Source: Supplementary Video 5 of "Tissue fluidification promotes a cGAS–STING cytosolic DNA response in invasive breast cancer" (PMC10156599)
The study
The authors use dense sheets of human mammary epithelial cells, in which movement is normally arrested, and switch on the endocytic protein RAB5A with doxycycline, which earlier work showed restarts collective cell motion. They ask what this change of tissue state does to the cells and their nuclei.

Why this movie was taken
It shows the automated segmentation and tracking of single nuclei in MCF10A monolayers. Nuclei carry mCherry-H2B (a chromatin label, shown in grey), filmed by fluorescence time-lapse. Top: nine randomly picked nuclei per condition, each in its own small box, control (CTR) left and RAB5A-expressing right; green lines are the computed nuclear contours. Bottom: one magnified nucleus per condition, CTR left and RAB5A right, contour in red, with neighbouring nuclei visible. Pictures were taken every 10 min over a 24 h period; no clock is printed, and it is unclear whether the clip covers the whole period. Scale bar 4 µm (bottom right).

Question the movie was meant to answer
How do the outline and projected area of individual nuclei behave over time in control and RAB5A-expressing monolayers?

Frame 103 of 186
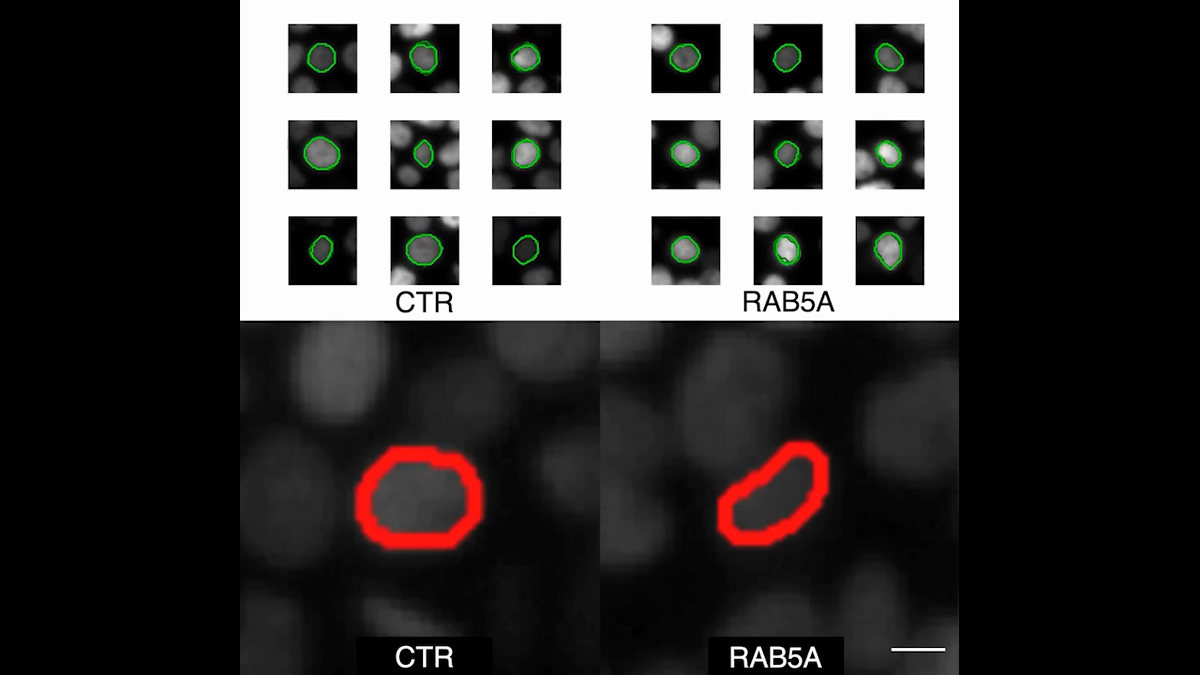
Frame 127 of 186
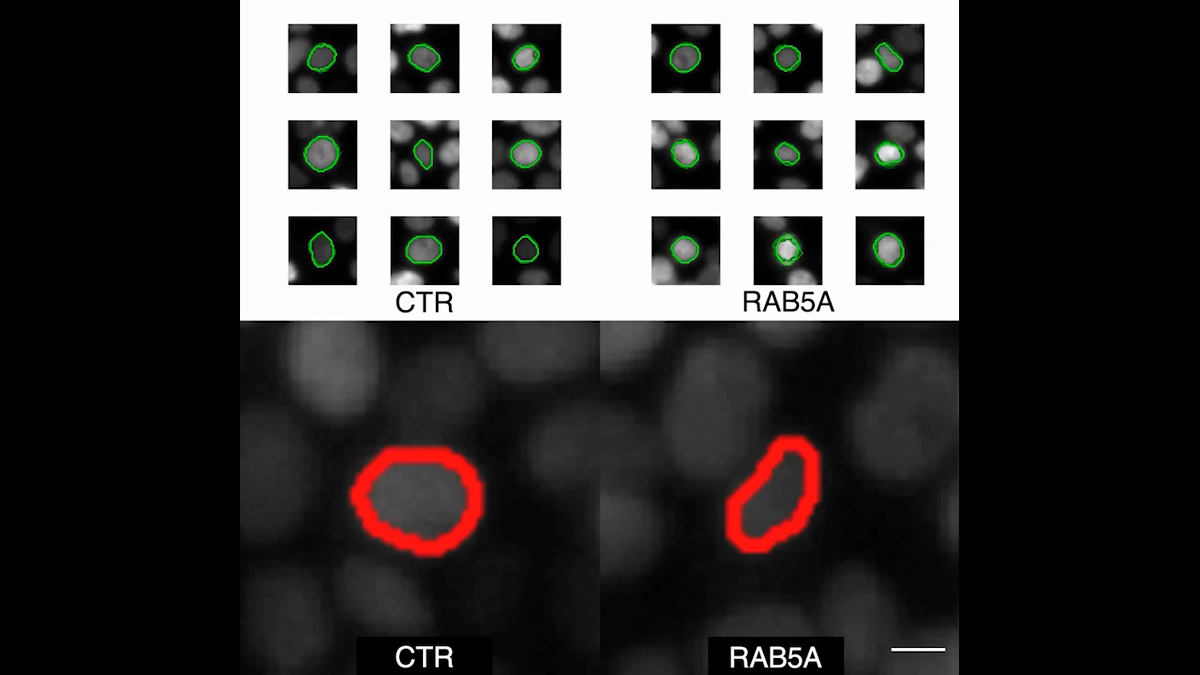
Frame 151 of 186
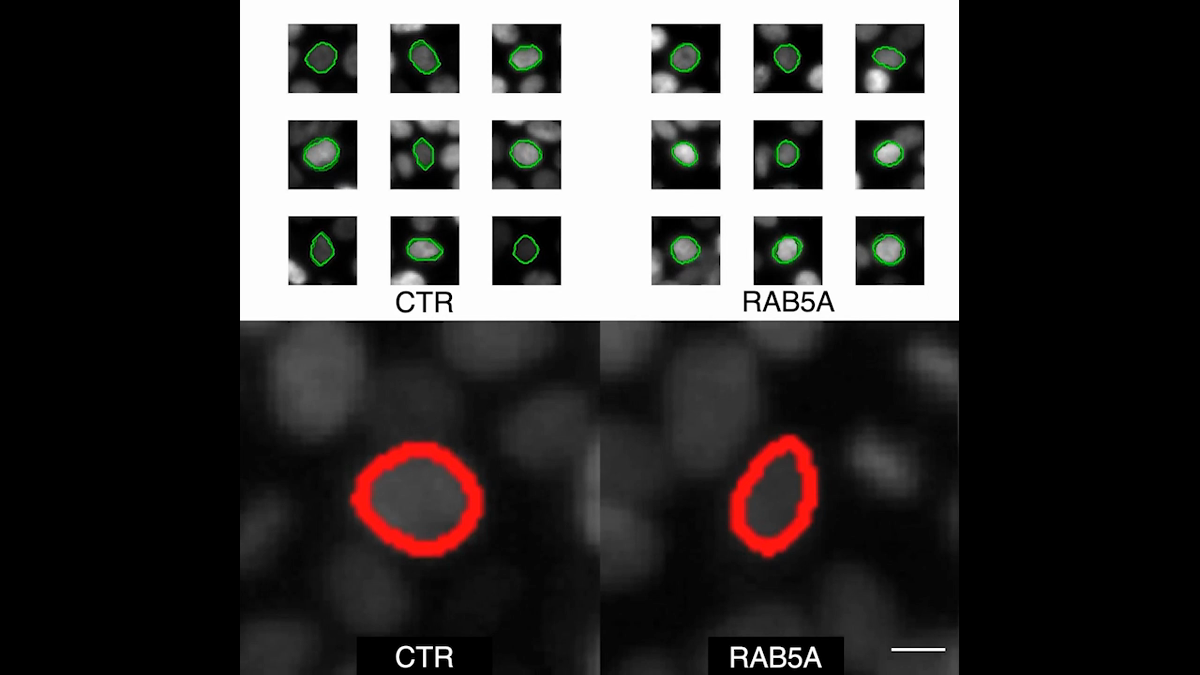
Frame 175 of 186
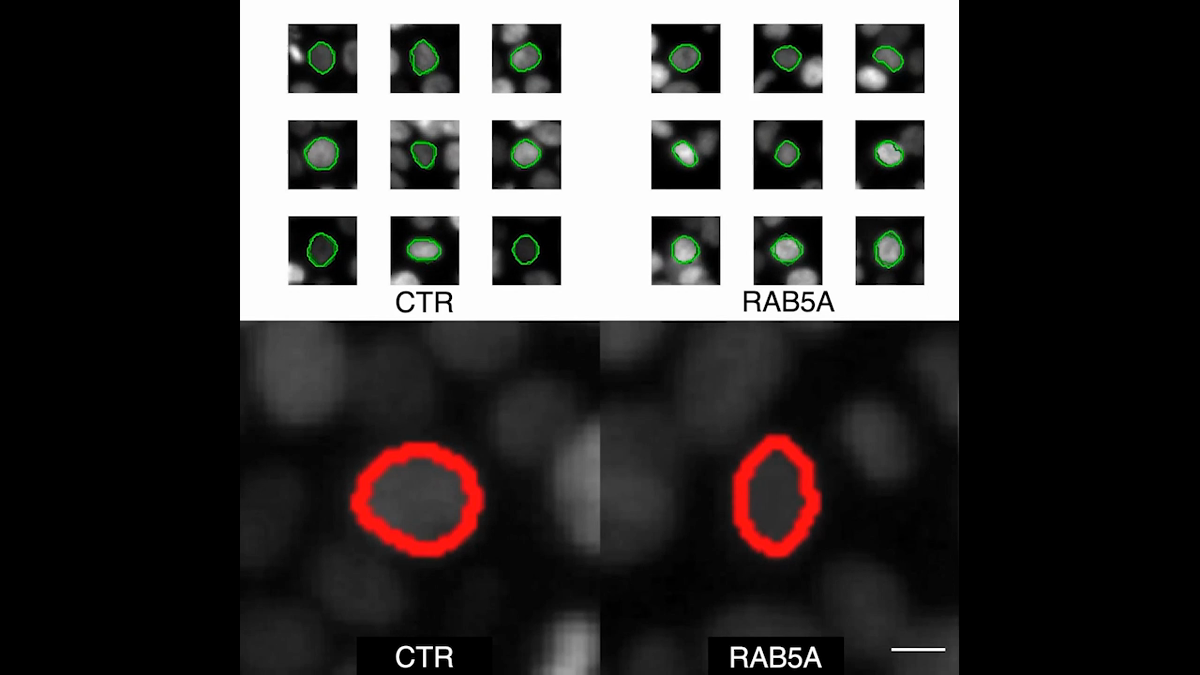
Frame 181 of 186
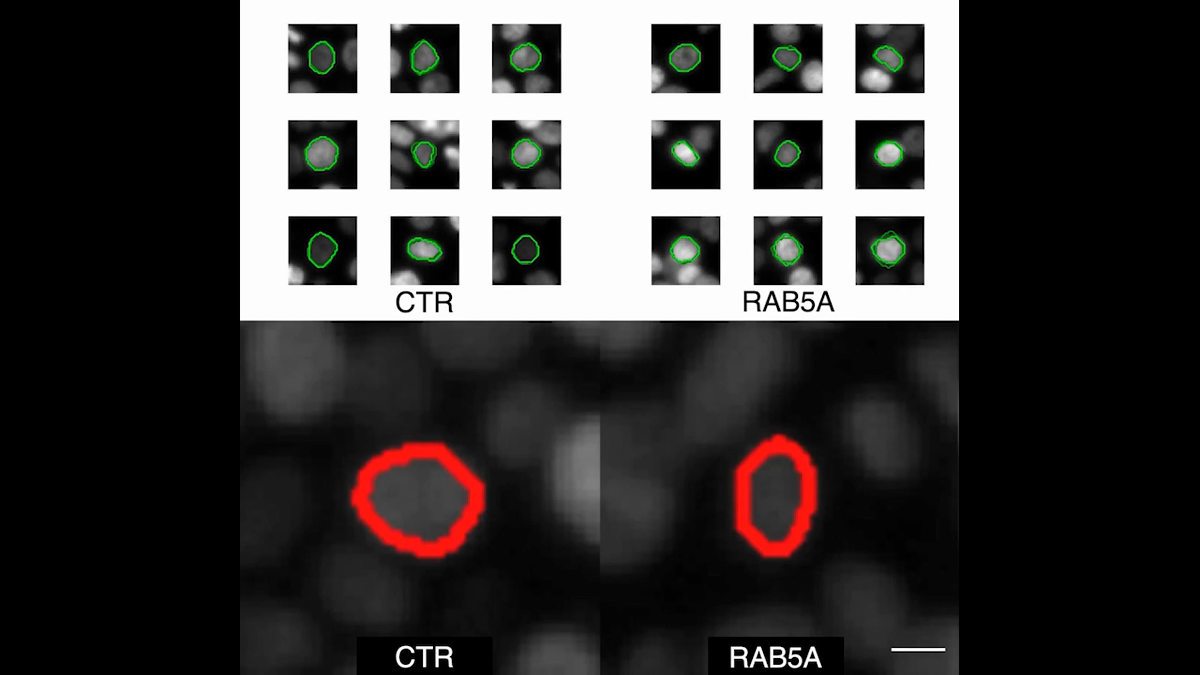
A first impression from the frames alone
Squeezed RAB5A nucleus stays elongated and then curves around the neighbour that deformed it. The frames show a fairly smooth oval becoming a slim, waisted rod as a much brighter nucleus appears at its flank (about frame 127). It swings sideways (139-151) and by 165-181 is a bean whose hollow faces the same neighbour. It does not recover its earlier oval in the roughly 1.5 h left, whereas the notches in other RAB5A nuclei smoothed out sooner. Inference: either the load persists because the neighbour stays in contact, or the lamina and chromatin have relaxed into the new shape (viscoelastic or plastic remodelling). A sustained, travelling indentation is the kind of load that could challenge nuclear envelope integrity, but no rupture can be seen with H2B alone. This is one nucleus in a small, coarsely pixelated box.

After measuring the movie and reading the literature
One nucleus stays squeezed beside its neighbour
In a flowing sheet of breast cells, one of 18 displayed nuclei became elongated as a bright neighbouring nucleus came close, stayed elongated for the remaining 100 minutes with the neighbour still beside it, and ended bean-shaped with its hollow facing that neighbour; that the neighbour caused this is likely but untested.

One of 18 displayed nuclei shows this event, and its cause is untested: the movie has no membrane, depth or force information, and the neighbour never leaves.

What is seen is real. Every image is held for six frames, so the 66 frames are 11 images over about 100 minutes. The nucleus had an average aspect ratio of 1.29. As a bright neighbour came close it rose to 1.59, then 1.96, and never fell below 1.51 afterwards. None of the other 17 nuclei stayed above 1.5 for more than four images. Its long axis lay nearly side-on to the neighbour in 11 of 11 images, and in the last three the hollow faced the neighbour within 12 degrees by the contour and 7 degrees by the chromatin. In simulated images, a bright object at the observed gap made no hollow in a true ellipse.

Several results narrow the first reading. In 5 of 11 images the chromatin hollow was on the far side, facing a dim nucleus about 3 pixels away, so the early waist looks like a two-sided squeeze. The contour hollow pointed away in one image and nearly vanished before the final bean formed. Summed signal dipped about 20% early on, so some early area loss may be clipping or tilt. A different bright neighbour at a similar gap earlier did not elongate this nucleus.

Nor does a general rule follow. Across the 18 nuclei, elongation rose with neighbour load at p<0.05 in only three, including this one, and one control went strongly the other way. Nuclei tend to be narrower toward bright neighbours in controls as well as RAB5A, and Video 6 shows neighbour-facing dents in both conditions, without repeated persistence and with a possible thresholding bias. RAB5A specificity is not supported.

The best explanation is ordinary crowding between two neighbours that stay (0.65, inferred). The rebound in area and fading hollow favour shape following present conditions; plastic remodelling is neither shown nor excluded. Rupture cannot be judged from H2B.

The source paper already says nuclei deform under neighbours' relative motion and quantifies area strain, and shows cGAS at the apex of a dented nucleus; Extended Data Fig. 6 adds nothing on this. The nearest study reports MCF10A nuclear wrinkles that appear when neighbouring nuclei approach and persist when they stay. What remains new is one well-measured bean facing its neighbour.

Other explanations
1. Cell stretching or flow shear shaping the nucleus, with the neighbour a bystander: 0.15. For: the weak general link between approach and elongation, and the earlier non-event. Against: the final hollow faces the neighbour. Needs a membrane label.
2. Overlap in z or nuclear tilt: 0.1. For: signal dip of about 20% at tp24. Against: signal normal at tp29-31 while the bean persists. Cannot be excluded in 2D.
3. Contour clipping or glare as the whole story: 0.05. Against: in simulations a bright object 3 px or more away made no hollow in a true ellipse, and nearer ones raised area and lowered AR, opposite to what is seen; the final bean is in the chromatin itself. For: my watershed only approximates the authors' code.
4. Lasting viscoelastic or plastic remodelling as the reason for persistence: 0.05 as main cause. Recovery is untested because the neighbours never leave. Area rebound at tp25 and the flattened hollow at tp27-28 argue against a frozen shape; AR never returning to its mean is compatible with it.
Mitosis or death of the tracked nucleus: no condensation or fragmentation seen to the end; under 0.03.

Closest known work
PMC13650492 (passages opened), nearest: live MCF10A monolayers; nuclear wrinkles appear as the distance to neighbouring nuclei falls, vanish as cells part, and persist at high density where neighbours stay close, with no detectable rupture. Same: cell line, neighbour distance, persistence under sustained confinement. Differs: envelope folds, no RAB5A, no hollow direction. Left as new: one example of a side-on bean whose hollow faces one neighbour.
PMC9165292 (passages opened): jammed and RAB5A-flocking monolayers; nuclear deformation rate follows velocity divergence. Averages, no facing indentation seen in the passages.
PMC11450824 (passages opened): packed fly-embryo nuclei deform or disperse to relieve internuclear tension. Different tissue.
PMC9376816 (passages opened): transient nuclear dents around microposts, rupture rare (about 5%). Artificial obstacle.
PMC8730821 (passages opened): moving cell boundaries irreversibly shape nuclei; dents need not mean large stress.

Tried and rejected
A check crop missed the box; redone in a check. A check failed on a library attribute; redone in a check.
Generality in the 18 boxes: bright approach does not reliably elongate nuclei (3 of 18 with p<0.05; C32 opposite), so no general claim is made.
RAB5A specificity: no support.
Glare: simulated, rejected as the whole explanation.
Video 6: per track, dents face the nearest neighbour 0.45 (95% interval 0.34-0.57) in control and 0.48 (0.35-0.62) in RAB5A, chance 0.25; elongation side-on 0.54 (0.48-0.60) and 0.67 (0.60-0.73), chance 0.33. Local thresholding near neighbours can inflate the dent figure, and no null for it was run. Track linking used a simple distance rule.
The neighbour's own elongation was seen but it touches the box edge, so is not claimed.
Not runnable here: neighbour removal, z-stack, membrane, lamin or leakage marker.

